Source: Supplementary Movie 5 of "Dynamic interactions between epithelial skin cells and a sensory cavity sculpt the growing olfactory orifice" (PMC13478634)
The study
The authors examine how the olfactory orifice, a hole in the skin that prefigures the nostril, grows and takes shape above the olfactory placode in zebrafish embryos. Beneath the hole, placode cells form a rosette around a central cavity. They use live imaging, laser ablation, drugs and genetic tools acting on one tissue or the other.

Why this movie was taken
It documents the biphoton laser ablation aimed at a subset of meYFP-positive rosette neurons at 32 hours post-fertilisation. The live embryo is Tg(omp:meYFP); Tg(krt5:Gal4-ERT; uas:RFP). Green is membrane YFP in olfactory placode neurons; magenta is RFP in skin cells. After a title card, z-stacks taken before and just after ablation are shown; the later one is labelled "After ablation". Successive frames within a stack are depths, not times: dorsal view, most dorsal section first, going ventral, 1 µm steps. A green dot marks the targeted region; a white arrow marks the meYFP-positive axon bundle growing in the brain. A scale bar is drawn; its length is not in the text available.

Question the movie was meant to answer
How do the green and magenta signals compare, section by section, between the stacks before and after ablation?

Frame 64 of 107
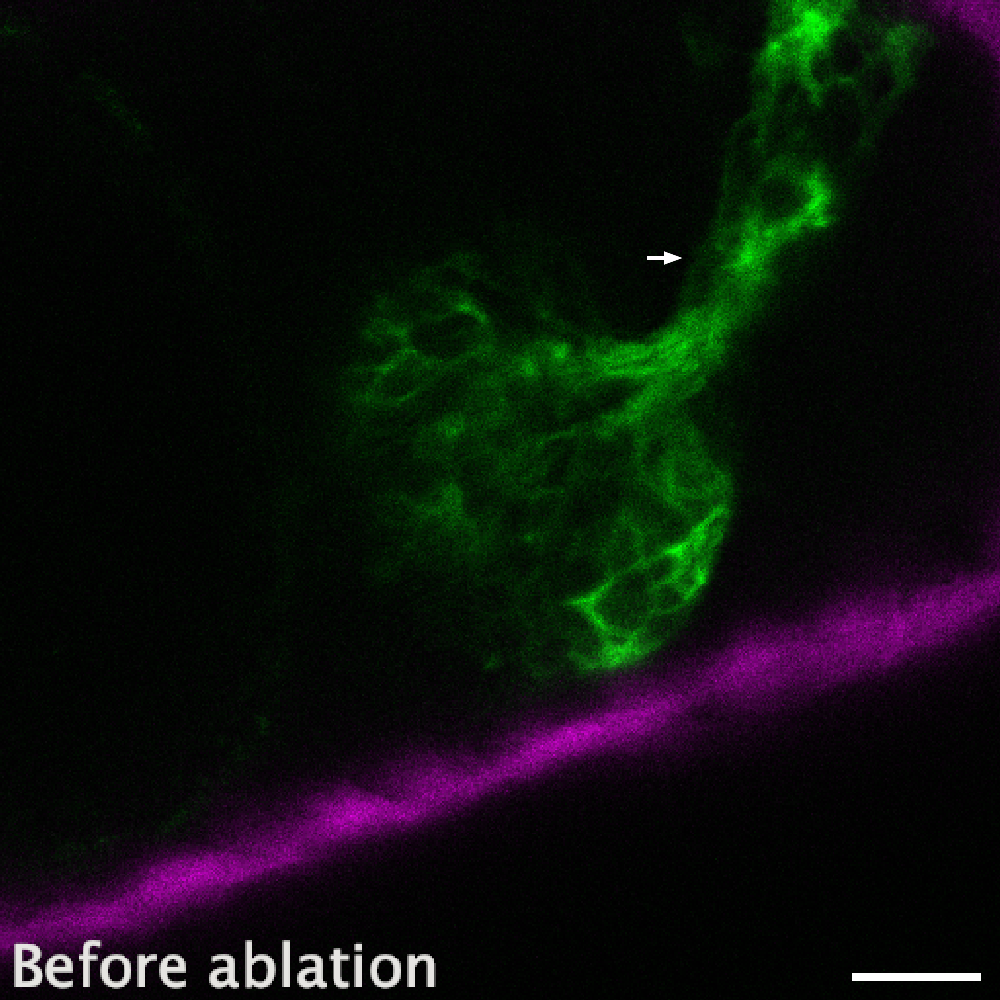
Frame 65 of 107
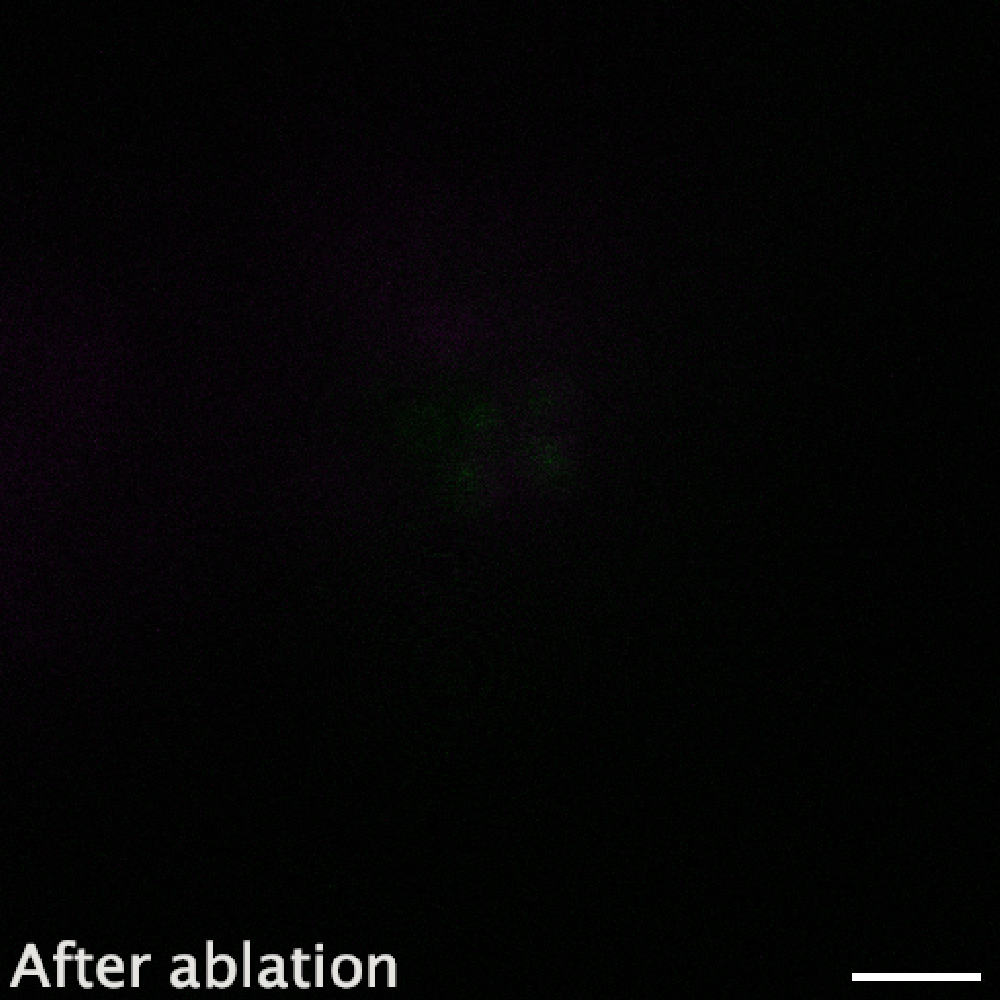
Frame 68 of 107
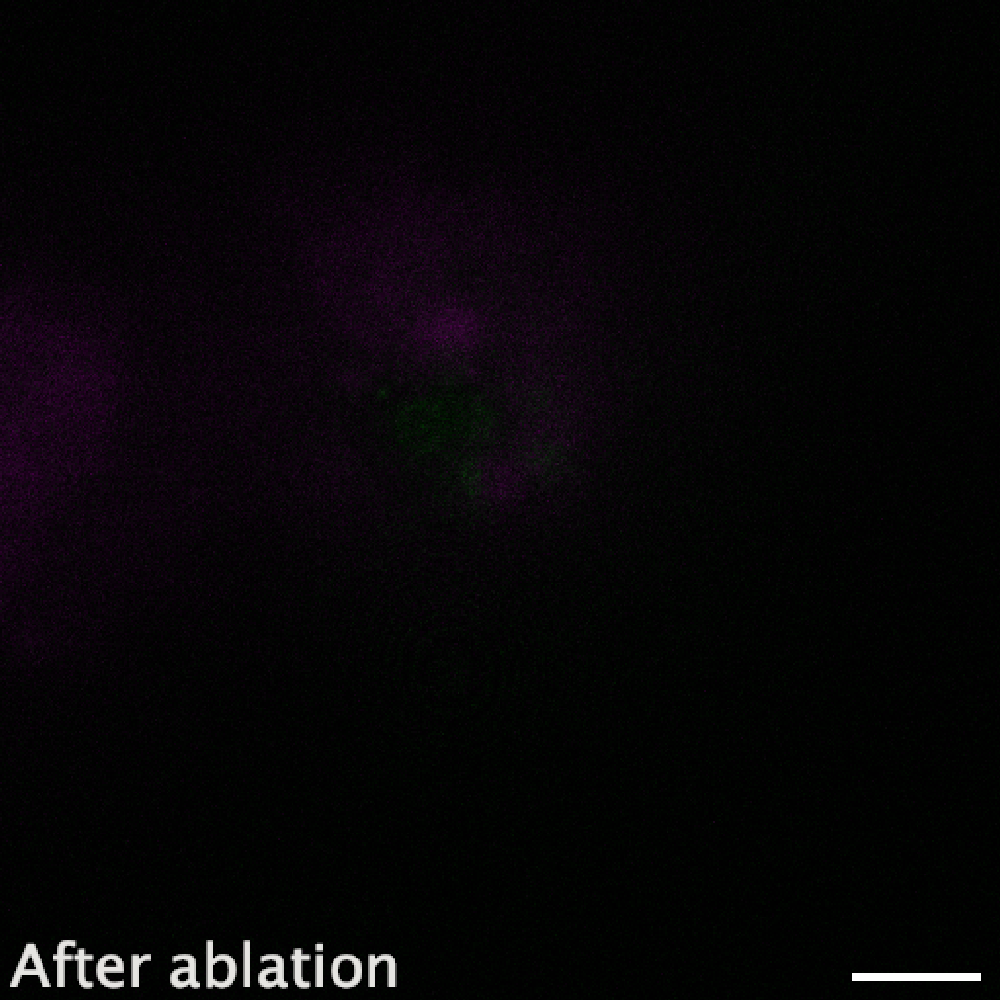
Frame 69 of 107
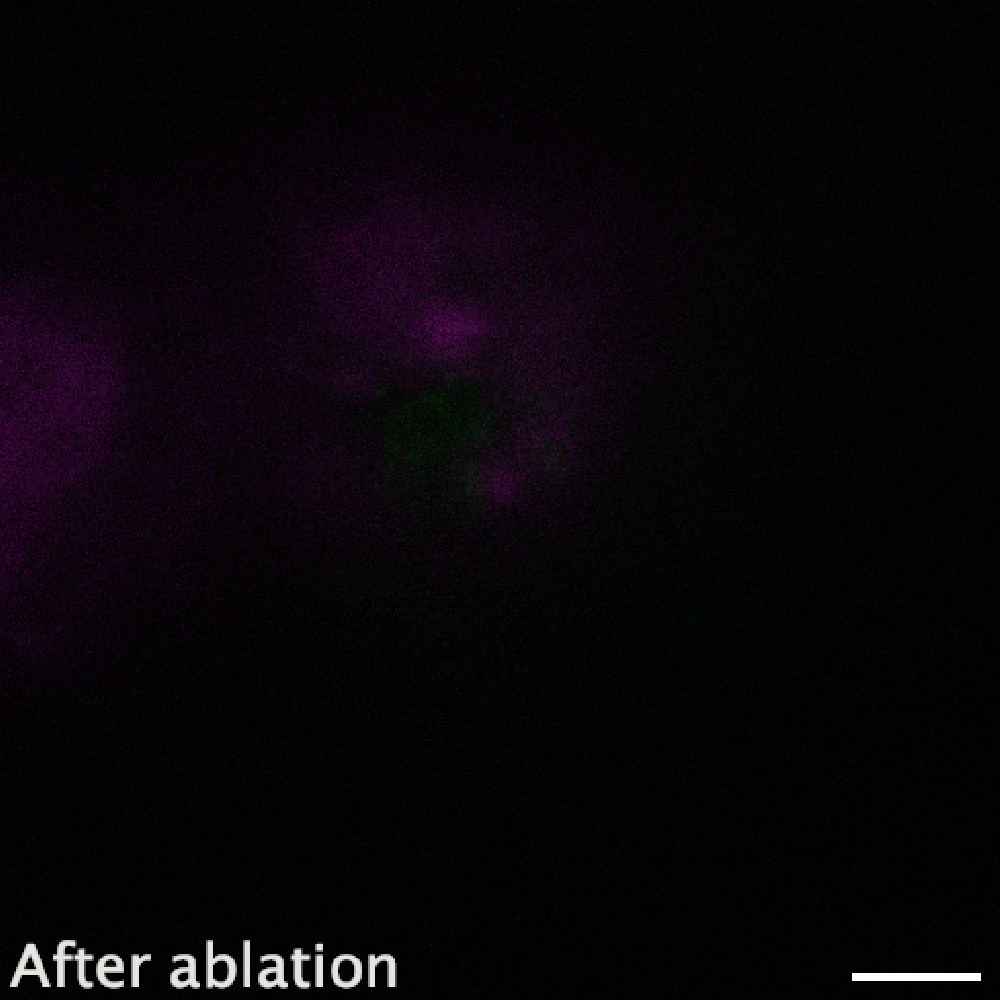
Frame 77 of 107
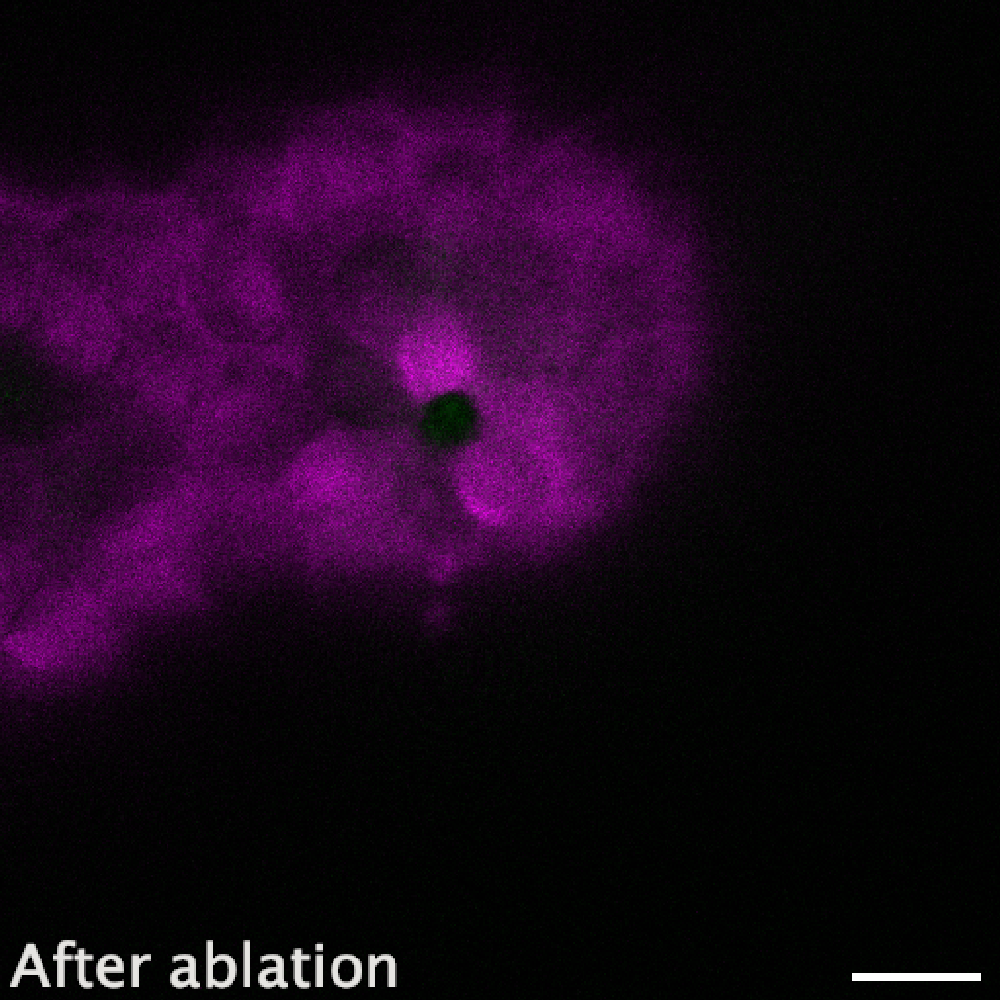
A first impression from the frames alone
New YFP-positive rounded material fills the orifice mouth after a lesion made below it. Frames show a grainy YFP disc that resolves into small bodies with a brighter core inside the RFP-free hole (67-76). Matched sections before ablation (24-32) show only dim signal there. It has no matching RFP, so it is unlikely to be skin. Inference: membrane from damaged neurons was vented through the rosette's central channel, so the rosette centre would already be open to the water at 32 hpf. Fluid driven through the lumen could then inflate and hold open the hole. Dendritic tips swollen by damage are an alternative. The material was not seen arriving.

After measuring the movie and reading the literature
Laser-killed nose cells may leak out through nostril
In the one zebrafish embryo filmed, a green-labelled core and two small round bodies, seen only after a laser destroyed some developing smell neurons, lay in and just outside the newly opened nostril, and are most likely neuron debris or swollen neuron tips, though nobody saw them arrive.

What is missing comes first: this is one embryo, with one stack before and one after, no off-target ablation and no image of the material arriving. Cause and route are therefore untested.

The observation holds. After ablation, a green core sits in the orifice mouth and two round bodies about 7-9 um across lie beside and above it, outside the skin. At matched depth the core is two to three times brighter than before. Rings fitted to the two bodies gained 6.4 and 7.1 grey levels; none of 300 control rings elsewhere in the same sections came close. The rim is clear in body 1 and weak in body 2. The first reader's "only dim signal" before ablation is right, but it matters: faint green patches already lay above the skin and are still there afterwards. A coarse sum of green over the region shows no gain in the topmost sections, so the change is local.

The bodies carry no added red, whereas the rim of the lesion does. My first version of that contrast selected red pixels and overstated it; with unselected rings it is weaker but still present. The material is thus most easily read as neuronal membrane YFP, though no spectrum was taken.

A green column runs through the hole after ablation only, and green at the rosette centre has fallen. Free debris and swollen, still attached dendritic tips both fit. One body lies about 13 um from the hole axis, which leans towards free debris without excluding a stalk. Below frame 79 the material cannot be told from the neurons, so the column is not traced to the lesion. A laser bubble may have pushed it: bubble bursts are reported to drive liquid jets in culture.

Of the reader's larger claims, that the rosette centre is open at 32 hpf is already stated and drawn in the source paper. That fluid inflates and holds open the hole is not supported: apparent widening ranges from 4 to 82% with the choice of matching, and ablated placodes have smaller orifices at 48 hpf.

Fig. 3e, which reports this experiment, shows only 48 hpf outcomes; Fig. 4b and Supplementary Fig. 2 show other ablations without a neuron label. Neither they nor the passages found mention such bodies. What remains new is small: probable injury debris at an opening already known to be open, in one embryo. It is a modest caution for reading such ablations.

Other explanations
1. Attached swollen tips or blebs (0.30, within the 0.80). For: dendrites end at the cavity; column through the hole. Against: body 2 is about 13 um lateral to the hole axis in sections above the local skin, though a hidden stalk is not excluded.
2. Pre-existing debris that moved, or debris from elsewhere in the medium (0.13). For: green patches were above the skin beforehand. Against: south and east patches stay in place at 0.81-0.96 brightness, and no earlier counterpart of the core or rings was found.
3. Laser-generated autofluorescence or an optical ghost (0.05). For: no spectrum was recorded, and lesion autofluorescence exists. Against: the lesion rim gains red, the bodies do not, and they lie elsewhere in xy and about 20 um above. My first rim ratio (76 vs 71) was from pixels selected for red; unselected rings give G 54, R 24-26, a weaker contrast.
4. Section mismatch or gain (0.02). Against: checks.
5. Fluid inflates and holds the hole open (the reader's further step): not shown. RFP-free area ratio is 1.20-1.47 at offset 43, 1.04-1.51 at 44, 1.33-1.82 at 42; one time point, and orifices are smaller at 48 hpf after ablation.

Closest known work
Nearest opened: PMC13478634 (source; text passages, Figs 1, 3, 4, Supplementary Fig. 2). Same preparation, cavity already open at 32 hpf. Left as new: only the green core and two bodies in the mouth after ablation, in one embryo.
PMC9643501 (opened passages): femtosecond lasers leave gas bubbles near cells and bubble burst can drive liquid jets; same possible driver, but in culture, with no expulsion through an epithelial hole.
PMC7952648 (opened passages): olfactory pits just formed at 36 hpf, OMP neuron dendrites reach the pit surface; no ablation.
PMC5665469 (listing only): femtosecond laser used to study extrusion of cells from zebrafish embryonic epithelia by actomyosin rings; no existing hole.
The group's 2023 Dev Cell opening paper (cited) was not returned by my searches and is unread.

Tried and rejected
Gain, depth mismatch and red bleed-through. The red-selected lesion-rim ratio was biased and replaced by rings around the green dot; rings around an automatically found minimum in a check were off-centre in frames 89-93 and are not used. Ring-fit column offsets in a check were wrong; sizes kept, profiles redone. Orifice widening depends on matching and is not claimed. The large-box green sum was dominated by haze and partly negative.

